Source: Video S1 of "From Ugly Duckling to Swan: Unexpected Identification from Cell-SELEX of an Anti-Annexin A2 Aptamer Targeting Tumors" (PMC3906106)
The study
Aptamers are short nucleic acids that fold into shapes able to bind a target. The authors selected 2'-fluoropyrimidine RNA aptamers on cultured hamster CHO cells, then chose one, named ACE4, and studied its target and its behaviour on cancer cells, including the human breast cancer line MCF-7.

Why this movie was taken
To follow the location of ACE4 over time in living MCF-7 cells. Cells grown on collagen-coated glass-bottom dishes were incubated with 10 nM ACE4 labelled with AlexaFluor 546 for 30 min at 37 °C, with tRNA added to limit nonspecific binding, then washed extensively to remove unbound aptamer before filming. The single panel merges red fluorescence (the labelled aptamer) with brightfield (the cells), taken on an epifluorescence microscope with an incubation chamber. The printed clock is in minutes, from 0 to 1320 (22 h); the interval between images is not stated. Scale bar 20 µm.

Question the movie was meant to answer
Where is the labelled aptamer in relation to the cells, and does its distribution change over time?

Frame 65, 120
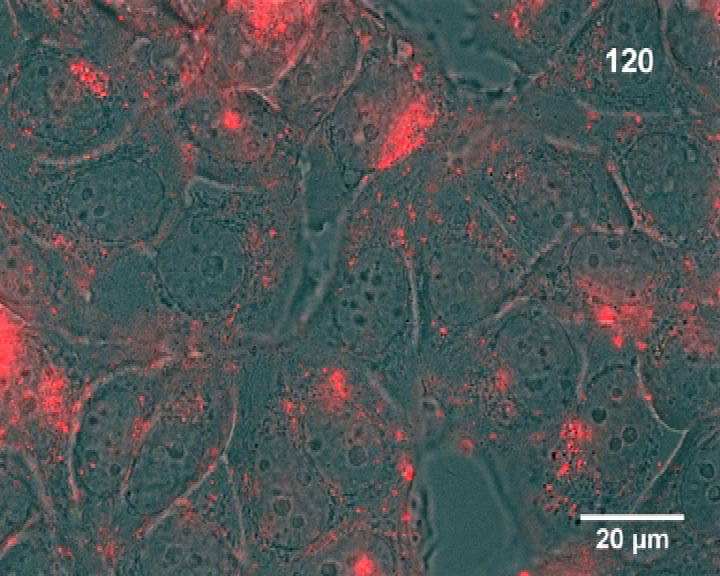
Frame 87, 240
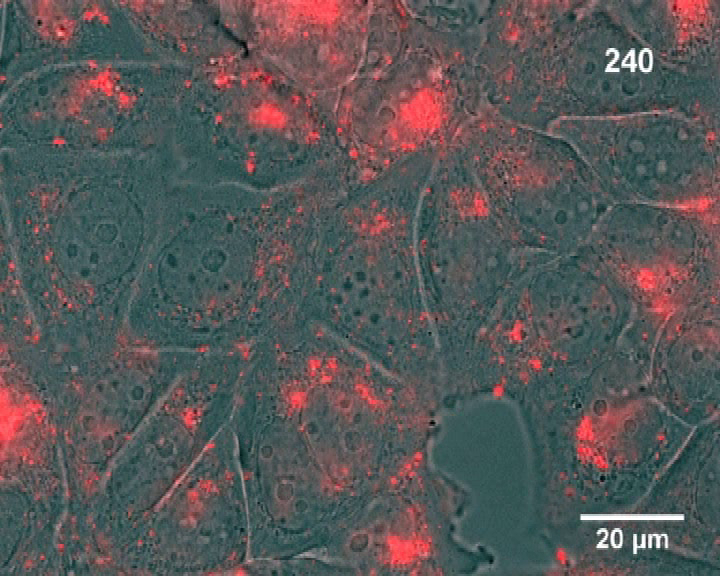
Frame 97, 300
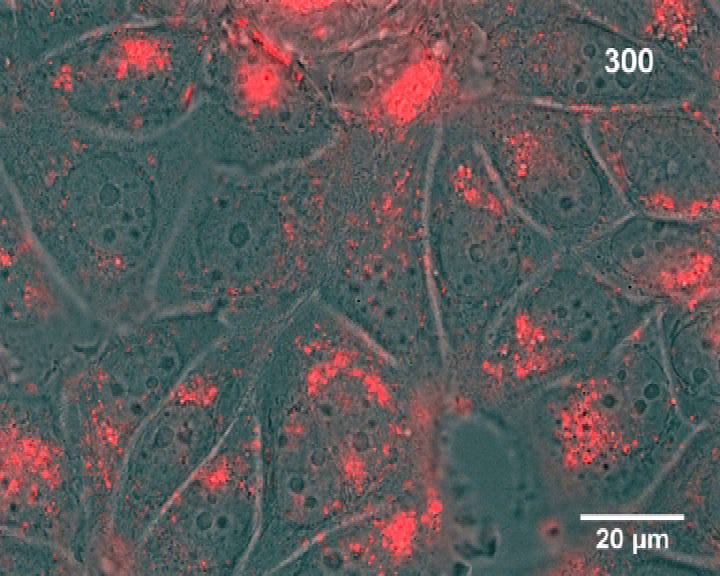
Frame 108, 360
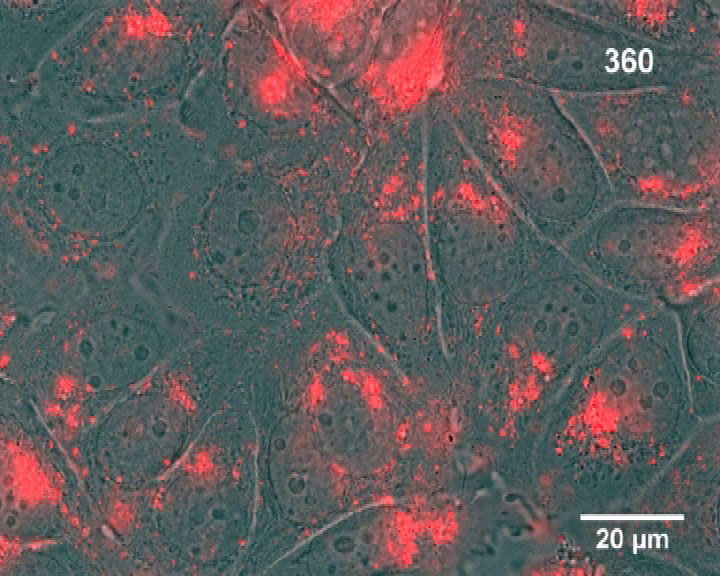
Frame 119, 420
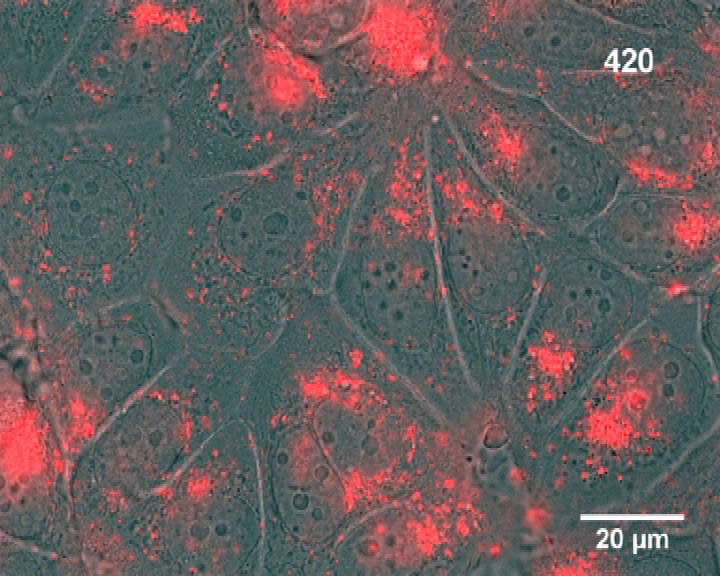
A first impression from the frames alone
Vesicular ACE4 appears to gain brightness and area hours after the aptamer was washed away. Frames: at 60-120 min most cells hold small or loose puncta; by 360-600 min many hold large, near-saturated clusters, although no aptamer was being added. Established: a pulse-chase without new ligand should not gain total label. Inference: membrane label too thin to see may be concentrating into fewer vesicles, vesicles may be moving into focus as cells thicken, dye may be relieved of quenching as the RNA is cut in lysosomes, or the display may have been rescaled. The dequenching option would turn a retention signal into a degradation signal.

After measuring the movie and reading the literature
Red aptamer signal in cells partly recovers
After a labelled RNA aptamer was washed away, red signal in one field of breast cancer cells fell sharply, then in 6 of 6 followed cells rose again as vesicle clusters grew from about 2 to 7 hours, but the field total rose only about 1.3-fold and stayed below its starting level, and this movie cannot tell gathering of label from changes in cell shape, imaging or dye brightness.

The cause of this signal rise cannot be tested in this file: there are no raw red images, z-stacks, vesicle markers, lifetime data or control movie, and a test inside single cells came out against the simplest reading.

MCF-7 cells received a 30-minute pulse of red ACE4 aptamer, were washed, and were filmed for 22 h. The first reader saw clusters that were larger and brighter at 6-10 h than at 1-2 h. That is correct. In one field, after brightfield correction, bright area is 2.25 times larger at 420 min than at 120 min (interval 1.33-3.80), and 6 of 6 followed cells rise, by 1.45 to 2.41 times. Cluster cores are clipped. Mean red rises in 33 of 45 tiles; 12 do not.

The net gain is smaller. Integrated red rises 1.34-fold by 420 min (1.07-1.65), but the interval includes no change at 240, 300, 540 and 600 min. At 0 min the field had 2.38 times the 120 min signal. The total falls in the first hour, partly recovers, and drops again by 840 min. At 420 min, 4 of 5 cells are below their approximate starting value and 1 of 5 slightly above. The field as a whole therefore needs no label from nowhere.

Part of the change looks like gathering: puncta rise from 377 to 590 at constant width, and over the field bright pixels grow more than dim ones in 40 of 45 overlapping comparisons. But gathering should drain dim regions, and within followed cells dim pixels rise as well, as much as or more than bright ones in 3 of 5 cells. A simulated 1.5-fold gain also reproduces many values at 420 min. Gathering of pulse label is still my leading explanation, at about 40%, with imaging gain at 25% and cell height or haze at 20%.

Unquenching by RNA cutting is possible but unsupported: labelling aimed at about one dye per aptamer, and isolated puncta hardly brighten, although that measure proved insensitive.

The paper already says vesicle signal increases while surface signal vanishes by 2 h, and stays for 22 h; Fig. 6 shows this to 180 min. What remains is the later growth to about 7-9 h and its decline. The nearest outside study found rising stabilised RNA after a short pulse with unchanged lifetime. This is a real but probably ordinary late stage of uptake in one field.

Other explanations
1. Display, lamp or exposure gain (about 25%). For: the 120 min image times 1.5 gives mean 43.1 (seen at 420 min: 43.4), bright area 11.3% (11.8%), puncta 554 (590); dim and bright pixels rise together in most followed cells; brightfield drifts. Against: 12 of 45 tiles do not rise, cell ratios range from 1.45 to 2.41, the field histogram is not one gain in 40 of 45 comparisons (the 120-to-420 min comparison itself does not exclude one gain), and saturation swings 5.3%, 0.07%, 1.4%, unlike frame-by-frame auto-contrast.

2. Cell height, focus, or haze over the followed cells (about 20%). For: within-cell medians rise 1.8-2.5 times in 5 of 5 cells at 420 min; brightfield sharpness rises (1.11 to 1.19). Against: punctum width is constant.

3. Dye unquenched as RNA is cut (about 7%). For: serum digests the RNA (Fig. S4). Against: about one dye per aptamer; isolated puncta hardly brighten, though a control shows that measure is weak (a simulated 1.5-fold gain moves the median only from 50 to 51). Quenching by crowding is untested.

4. Re-uptake of aptamer shed into the medium (about 5%). Fits a trough then a rise. The floor is taken partly from the same images, so low medium signal cannot be measured.

5. Autofluorescence (about 3%): scramble reported blank, data not shown, duration unstated.

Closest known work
PMC3906106 (opened; source and nearest): same cells, probe and movie; already reports vesicle signal increasing as surface signal falls, and retention to 22 h. Left as new: measured growth to about 7-9 h, the size of the net change (1.34-fold from a trough, below the start), and the decline by 840 min.

PMC5344492 (opened): modified dual-dye RNAs in HeLa after a 15 min pulse; stabilised RNA rose over 24 h with no lifetime change, and crowded spots were quenched. Same: rise after a pulse. Differs: carrier transfection with possible uptake of attached complexes, FRET pair, not an aptamer.

PMC7857491 (opened): fluorophore-quencher DNA brightens when cut by lysosomal nucleases. Differs: built-in quencher, DNA, enzyme assay.

PMC4403856 (opened): Alexa-antibody internalisation measured by surface quenching, up to 4 h. Differs: antibody, continuous labelling.

Nine searches found no other description of this ACE4 time course; only open PubMed Central titles and abstracts were covered.

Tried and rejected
Frame-by-frame auto-contrast: rejected on saturation. Brightfield drift as whole cause: rejected, the rise survives fixed and per-frame floors. Entry of bright cells as whole cause: rejected, 6 of 6 followed cells rise. Brightness of isolated puncta as a test of gain: dropped, simulated gain shows it is insensitive. Histogram shape as proof of pure gathering: withdrawn, because within followed cells dim pixels rise with bright ones. The statement that no cell exceeds its start: withdrawn, 1 of 5 slightly does. The late rise as a second example: rejected, empty gap reddens too. Hidden brightfield texture as the source of the dim half: not supported, since cell-free gap spread is small (1-6 levels), though the gap lacks cell texture.

